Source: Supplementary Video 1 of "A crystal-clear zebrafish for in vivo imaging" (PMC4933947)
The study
The authors combine pigmentation mutations to make a transparent zebrafish for live imaging, and compare this genetic approach with PTU, a chemical commonly used to block melanin synthesis.

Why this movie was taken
It is part of a test of PTU and visual system function. Representative 4 dpf nacre Tg(elavl3:GCaMP5G) larvae, unanaesthetised and held in agarose, were filmed by confocal microscopy in the optic tectum (neuropil and periventricular neurons) contralateral to the stimulated right eye. GCaMP5G is a pan-neuronal calcium sensor, brighter when calcium rises. Top row: untreated control; bottom row: larva kept in 200 µM PTU from 24 hpf to 3 dpf. Left: unprocessed GCaMP5G fluorescence; right: the same recording as ΔF/F0, in grey levels. Bars moving in 12 directions (3 s each, 10 s between) and a blank-screen stimulus were shown. Acquired at about 4.1 Hz; the printed clock runs from 00:00 to 05:11, read as min:s. No scale bar is visible in the two frames checked; the recorded field should be about 106 µm wide (256 pixels of 0.415 µm).

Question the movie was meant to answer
How does calcium activity in the tectum during visual stimulation compare between control and PTU-treated larvae?

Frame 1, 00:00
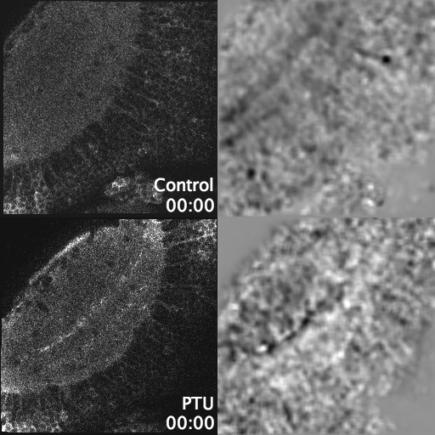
The optic tectum is the larval fish's main visual centre. Retinal ganglion cell axons from the opposite eye end in its neuropil, where they synapse on the dendrites of periventricular neurons, whose cell bodies pack the deeper layer. In both larvae the neuropil is the smooth oval of dense GCaMP5G-labelled processes. Beside it the cell bodies appear as small rings, since the sensor sits mainly in the cytoplasm and leaves nuclei dark, and thin neurites run from this layer into the neuropil.

In other work, moving bars drive direction-selective retinal inputs and tectal neurons (PMC3685220), and calcium enters as they fire. The test is whether PTU, which blocks melanin synthesis but also lowers thyroxine and reduces eye size (PMC3384602), changes that response.

At this moment neither tectum shows a coordinated response: ΔF/F0 is mottled across neuropil and cell bodies. In the control, one compact spot with a thin tail, probably a soma and its neurite, lies below its ΔF/F0 reference, but its raw fluorescence is not unusually low, so this need not mean the cell is silenced. In the PTU larva the dark ΔF/F0 line runs along a neuropil lamina that is bright in the raw signal; that too says more about the reference level than about low calcium. The strong lamina could reflect activity, imaging depth or expression, so it says nothing yet about PTU.

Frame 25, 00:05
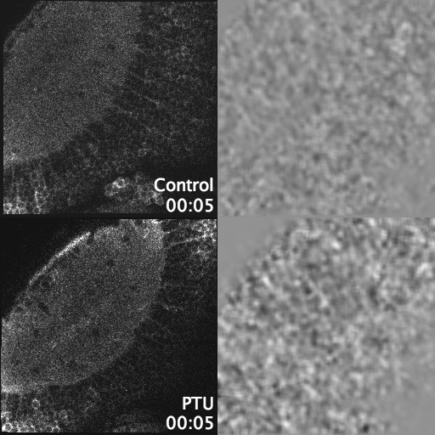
Both tecta relax over these five seconds from activity present just after recording begins. In the control, one periventricular cell doubles its raw fluorescence within a second, together with its neurite reaching into the neuropil, and is back near rest by about 00:03. This looks like a short burst of firing with calcium entering soma and process together. The surrounding neuropil rises by 10-20% at the same moment, so the cell did not act alone. The cell started from its ordinary resting level; its dark ΔF/F0 spot came from a reference that includes the burst. A weaker diffuse rise in the control neuropil near 00:03 is gone by 00:05.

In the PTU larva, the bright neuropil lamina falls from about 40% to 10% above its later resting level. The rest of the neuropil falls by less than 10%, the outer margin stays bright and the tissue does not shift sideways. Calcium therefore probably fell in one layer of retinal axons or tectal dendrites, although some fast bleaching or a small focus change could contribute. One deep periventricular cell brightens by nearly half by 00:03 and stays bright. The trigger is unknown: no stimulus label is shown, and the laser switching on could itself excite the eye. Neither recording yet shows a PTU effect.

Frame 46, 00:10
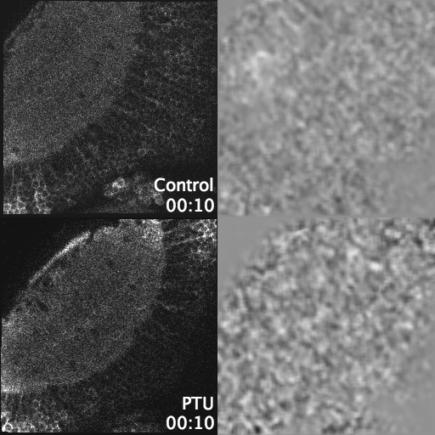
Both tecta stay mostly quiet for nearly five seconds; then the control neuropil begins to brighten. At 00:10 a diffuse ΔF/F0 rise appears toward its outer side, about 20 µm across and absent moments earlier. A patch that broad, without outlined somata, probably reflects calcium entering many retinal axon terminals, tectal dendrites or both. No group of periventricular cell bodies clearly joins in, so this may be input that has not yet driven spiking there. It is only just emerging and could fade, and its link to a stimulus is unknown.

The PTU tectum shows no comparable sustained rise. Small patches at about 00:07 do not last, and its coarser mottling probably comes from noise rather than greater activity. Its lamina keeps fading smoothly, from about 10% to 4% above resting level, and the deep cell that lit up earlier dims alongside it. The surrounding cells and neuropil landmarks hold their place, so a slow return of calcium to rest after the opening activity explains this better than a change of focus.

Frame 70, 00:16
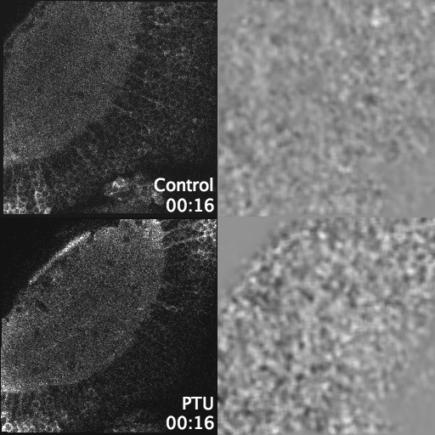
The PTU-treated tectum now produces its first sudden burst: around 00:12 a patch of neuropil roughly 35-40 µm long lights up from near its outer margin to mid-neuropil, raising raw fluorescence there by almost a quarter. It was absent at 00:11 and gone by 00:13. No somata are outlined in it and the tissue does not shift, so calcium probably rose together in many retinal terminals, tectal dendrites or both. So brief a burst could be a bar crossing one part of the retinal map or spontaneous activity; no stimulus label is shown. Either way, this PTU-treated neuropil can still produce a large local calcium transient.

The control's emerging neuropil rise did not build, and had nearly faded by 00:11. Near 00:15 a faint rise appears at the inner neuropil border, and by 00:16 a soma-sized spot brightens among nearby periventricular cells. Input driving that neuron is possible, but both signals are weak. Neither tectum recruits a clear group of cell bodies.

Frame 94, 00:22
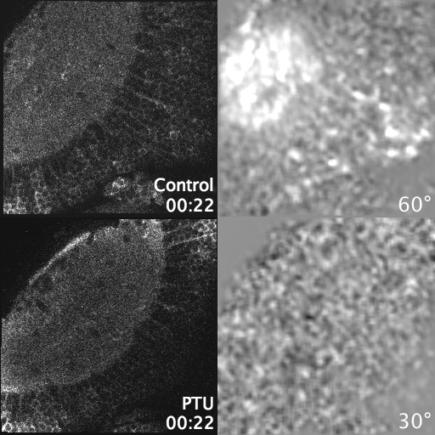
The control tectum now gives its first clear response to a labelled stimulus: as the 60° bar label appears, calcium rises within about a second across a patch of outer neuropil roughly 45-50 µm wide. This is probably retinal terminals and tectal dendrites in one part of the visual map. At 00:20 only a few spots are active among the periventricular cells. By 00:21 more somata and neurites reaching toward the neuropil light up, along with a separate deeper neuropil band parallel to its inner border, probably a distinct synaptic layer. By 00:22 the patch is weakening while several cell bodies stay bright. That order fits retinal input driving tectal firing, though slow GCaMP kinetics cannot prove it.

The PTU tectum, shown 30°, has only a faint neuropil rise at 00:20, gone by 00:21, with no clear somatic recruitment. Directions differ, so one trial cannot establish a PTU deficit. Its larger burst at 00:12 carried no direction label, so I now think it was probably spontaneous rather than bar-driven.

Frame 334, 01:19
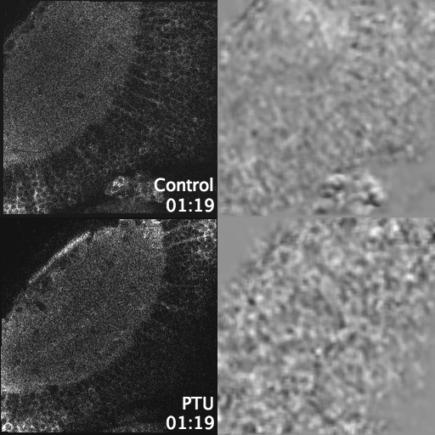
The control tectum answers two more directions, the first with its strongest response so far, while the PTU tectum answers neither of its own. Under 210° (00:41-00:48) raw neuropil fluorescence climbs by up to 46% and the densest crowd of periventricular cell bodies yet lights up. Under 0° (01:03-01:09) a weak neuropil streak and a few somata come first; by 01:06 a broad patch and about ten somata are bright. The active zone shifts toward the outer neuropil, as expected if a bar sweeps the retinal map. One neuron, with its neurite lit up into the patch, rises by about 150%, against 7% at 60° and 27% at 210°, so it may prefer 0°. After the label clears, neuropil loses most of its signal within a second while this soma is still bright at 01:11.

Since some somata brighten while neuropil is still weak, neuropil-before-soma is less clear-cut than at 60°.

The PTU tectum shows no rise under 240° or 210°, apart from a jolt of the whole tissue at 00:47. The 210° trial is the first direction seen by both fish, and it drove the control strongly. Yet at 00:59, with no label, a patch of PTU neuropil roughly 40 µm across flashes by about a fifth and is largely gone within a second, probably spontaneously. At 01:19 the control's paired light and dark cell edges indicate slight movement, not firing.

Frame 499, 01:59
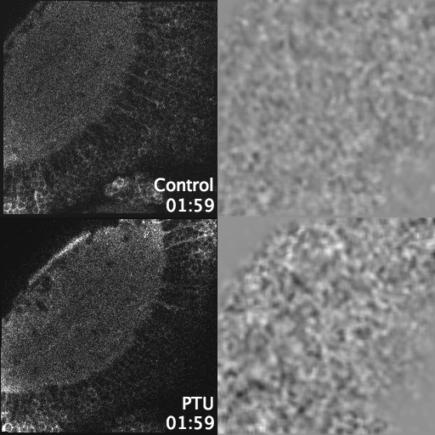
The control tectum gives its fourth and fifth visual responses, and the PTU tectum still gives none. Under 330° (01:25-01:31) an outer neuropil patch about 45-50 µm across brightens by over 20% on average and eight to eleven scattered somata join. The control is then mostly quiet, apart from one or two periventricular somata that brighten at 01:40 with no label, probably spontaneously. Under 270° calcium is already high in the outer neuropil by 01:48, when hardly any somata are active; by 01:50 several have joined, although the tissue also jolts in that second, and at 01:53 a handful remain bright while the patch contracts. This order again favours retinal input recruiting tectal neurons, although sensor lag and the smaller 270° signal limit the inference. The sparse somata suggest only some cells are driven past firing threshold, and different cells stand out than at 0°. Both layers are near baseline by 01:56, so firing has probably stopped and calcium has been cleared.

The PTU tectum shows only unstructured flicker under 120° and 180°, its fourth and fifth directions without a response, with its average neuropil signal changing by about 1% or less. Paired bright and dark margins at 01:44 are movement. A weakened visual response looks more plausible, but small signals could still hide in the noise.

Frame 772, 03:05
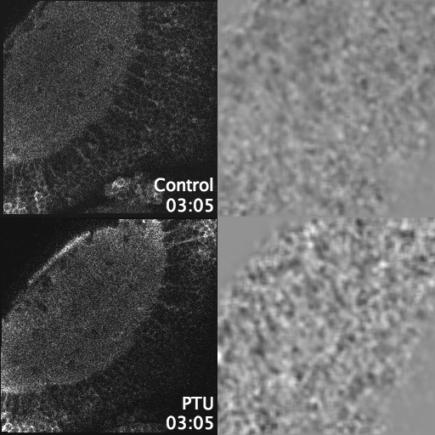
The control tectum ignores a blank screen but answers two more bars, while the PTU tectum misses three and then bursts on its own. During the control's blank stimulus (02:08-02:13) the neuropil stays flat and only one or two isolated somata brighten, so its responses need moving bars and are not a fixed rhythm. Under 300° (02:31-02:37) an outer neuropil patch about 43 µm across rises by nearly 20% with six or seven somata. Under 90° (02:54-03:00) it rises by about 13%, the weakest response so far, with three to five somata, and is near baseline by 03:02. Because 270° also drove outer neuropil, this region probably pools inputs with different direction preferences, while individual tectal neurons may be more selective.

The PTU neuropil is flat on average under 60°, 90° and 150°; 60° and 90° both drove the control. At 02:39, about two seconds after its 90° label clears, a neuropil patch about 35 µm across brightens by some 60% locally and fades over roughly two seconds, as strongly as a control response. The dark ΔF/F0 patch that precedes it there has no matching fall in raw fluorescence: it is a reference level raised by the burst, not inhibition. One late burst could be spontaneous or a delayed response. At 02:59 movement at the outer margin obscures a faint brightening. Eight directions have now failed in this larva, although retina and tectum cannot yet be told apart.

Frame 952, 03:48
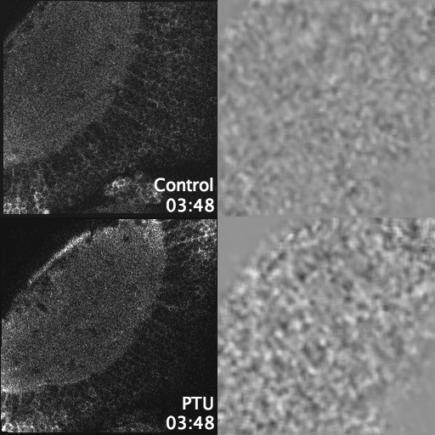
The PTU-treated tectum again fires without a labelled stimulus, then stays silent when a bar is shown. At 03:34 a neuropil patch roughly 20-25 µm across brightens by about a sixth at one end of the imaged neuropil, and is gone by 03:35. By 03:36 one soma-sized spot in the periventricular layer is active, and it lingers to 03:39; the patch may have driven it, but this is one instance. This fits the earlier unlabelled bursts being spontaneous; in other work, tectal assemblies are active even after both eyes are removed early (PMC6161857). Under 0° a broad brightening at 03:19 comes with light and dark edges along the outer margin, so movement cannot be excluded, and under 300° at 03:38-03:43 nothing stands out. A response as strong as its own bursts should be visible, so the deficit looks more like poor visual drive than a tectum unable to fire.

The control answers 150° strongly (03:15-03:21), with a patch reaching over 50 µm and about ten somata, then 120° more weakly (03:38-03:43), with outer-neuropil activity, scattered somata and a distant cluster. A jolt at 03:41 interrupts the second response; bright processes near the inner neuropil border follow at 03:42, and one soma lingers at 03:45. By 03:48 both layers are at baseline. 0°, 120°, 150° and 300° have now been shown to both fish and drove only the control clearly.

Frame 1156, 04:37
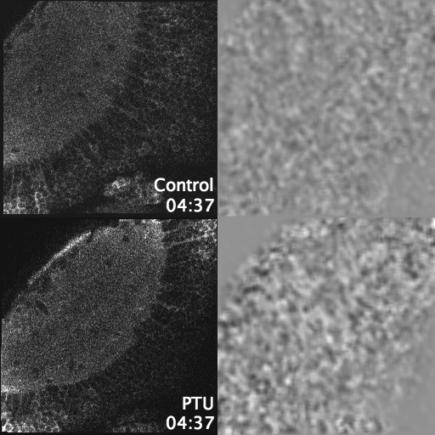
The control tectum answers 30° and then 180° with one of its strongest responses, and the neuron that stood out under 0° fires again. Under 30° (04:00-04:05) outer neuropil rises by about 16% with seven to ten somata. At 04:14 a different neuropil region and nearby somata brighten with no label, so this larva is spontaneously active too. By 04:23, under 180°, a patch about 50 µm across and around a dozen periventricular somata are bright, and streaks within the patch brighten even in the raw signal, probably the most active axons or dendrites. The 0° neuron more than doubles its fluorescence, its neurite reaching toward the patch, yet it rose by a third or less under every other direction shown to this fish so far. It therefore seems to prefer an axis of motion, or the bar's orientation, rather than one direction. At 04:30 it is still about 45% above rest while neuropil is back to baseline, probably because thin processes clear calcium faster than cell bodies or because the cell keeps firing.

The PTU tectum does not respond to 330°, which drove the control earlier; its brightening at 04:15-04:16 accompanies movement. Its flat signal under the blank screen is expected and not another failure. At 04:34, about six seconds after the blank, a neuropil patch rises by about a sixth without a label and fades over one to two seconds, probably another spontaneous burst. Ten directions have now been seen by both fish.

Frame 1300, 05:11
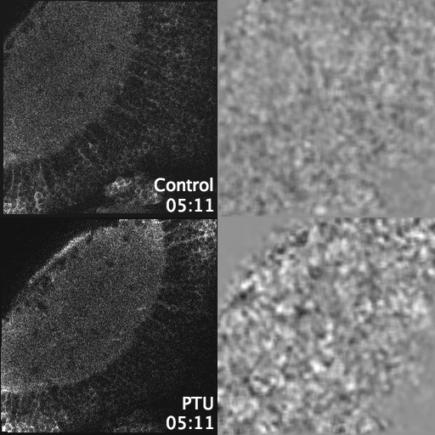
The control tectum answers its last labelled direction and recovers quickly, while the PTU tectum misses its last one. Under 240° (04:44-04:49) calcium is high across an outer-neuropil patch about 37-43 µm across and in several scattered periventricular somata, and by 04:52 both layers are near baseline. The control neuropil then rises twice without a label, diffusely near 04:55 and, at one end of the imaged neuropil, by about a fifth in raw fluorescence at 04:58. The second looks weak in ΔF/F0 because the reference follows it. Neither recruits a clear group of somata, so both are probably spontaneous. The control is then mostly quiet.

The PTU tectum shows no distinct response to 270°. Its stronger mottling at 05:11, with paired light and dark edges along the outer margin, suggests movement rather than firing. Both fish have now seen all twelve directions: average outer-neuropil signal rose by 13-31% in the control for every one, while PTU neuropil changed by less than 2% for any. Unmatched directions can no longer explain the difference. Taken with its unlabelled bursts, this larva probably has weakened visual drive, unless its responding part of the retinal map lies outside the imaged plane. One fish per condition cannot establish a PTU effect or separate a retinal fault from a tectal one.

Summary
Retinal axons from the stimulated eye contact tectal dendrites in the neuropil, and periventricular neurons fire when that input is strong enough. GCaMP5G reports the resulting calcium rise in both layers. The control tectum responded to all twelve bar directions: 60° (from 00:20), 210° (00:41), 0° (01:03), 330° (01:25), 270° (01:48), 300° (02:31), 90° (02:54), 150° (03:15), 120° (03:38), 30° (04:00), 180° (04:21) and 240° (04:44). Its neuropil stayed flat under the blank screen (02:08-02:13). Each time a patch of outer neuropil, usually 40-55 µm across, lit up with scattered somata for about as long as the label was shown; neuropil returned to baseline within one to two seconds. This probably reflects retinal input recruiting a sparse set of tectal neurons, followed by calcium clearance. Small unlabelled rises occurred between stimuli.

The PTU-treated tectum showed no clear response to any of the same twelve directions. It nevertheless produced brief neuropil bursts without a stimulus label at 00:12, 00:59, 02:39, 03:34 and 04:34, the fourth followed by one active soma, so its circuit could still generate calcium transients. The 02:39 burst came two seconds after a bar label and could be a delayed response. One neuropil lamina was also brightly active when recording began and faded over about ten seconds. Both tecta end without a coordinated response at 05:11.

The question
The control tectum responds strongly and repeatedly to moving bars, whereas the PTU-treated tectum shows little or no visual response but keeps some apparently spontaneous activity. In raw fluorescence the control's outer neuropil rose on average by 13-31% for every direction, while PTU neuropil changed by less than 2% for any. The clearest control moments are 00:21, 00:43, 01:06, 01:28, 03:16 and 04:23. All directions were shown to both fish, and the PTU burst at 02:39, about 60% locally, shows that strong signals were detectable.

The movie answers the question partly. It shows a clear difference between these two larvae, but there is one fish per condition and one trial per direction. PTU ΔF/F0 is nearly twice as noisy, some frames show movement, and the imaged depth or part of the retinal map may differ, so it cannot establish PTU as the cause.

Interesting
1. The PTU tectum bursts without a stimulus label yet stays silent under bars. The fault may lie in the retina or its transmission to the tectum, and it would have outlasted PTU removal by about a day. Its lamina is active at recording onset; if that is a response to the laser, light may still reach the tectum and the loss may concern moving bars. Confidence is moderate for the dissociation, low for its site. Electroretinograms, calcium imaging of retinal terminals, whole-field flashes, imaging of the whole tectum and recordings in darkness would test this.

2. The control's outer neuropil responds to all directions, while different somata join each time. One neuron rose by about 157% at 0° and 115% at 180° but by a third or less at the other ten, as if tuned to an axis of motion or to bar orientation; orientation-selective retinal inputs are known in the tectum (PMC3685220). Confidence is high for the shared zone, moderate for this neuron's tuning with one trial each. Repeated randomised trials and a retinal-axon-specific sensor would test it.

3. Control neuropil fades before some somata. After the 0° and 180° labels neuropil lost most of its signal within a second or so, while that neuron took about two seconds to halve. Thin processes may clear calcium faster, or the neuron may keep firing. Confidence is high for the lag in this cell, low for its cause. Faster imaging with simultaneous electrophysiology would separate the two.

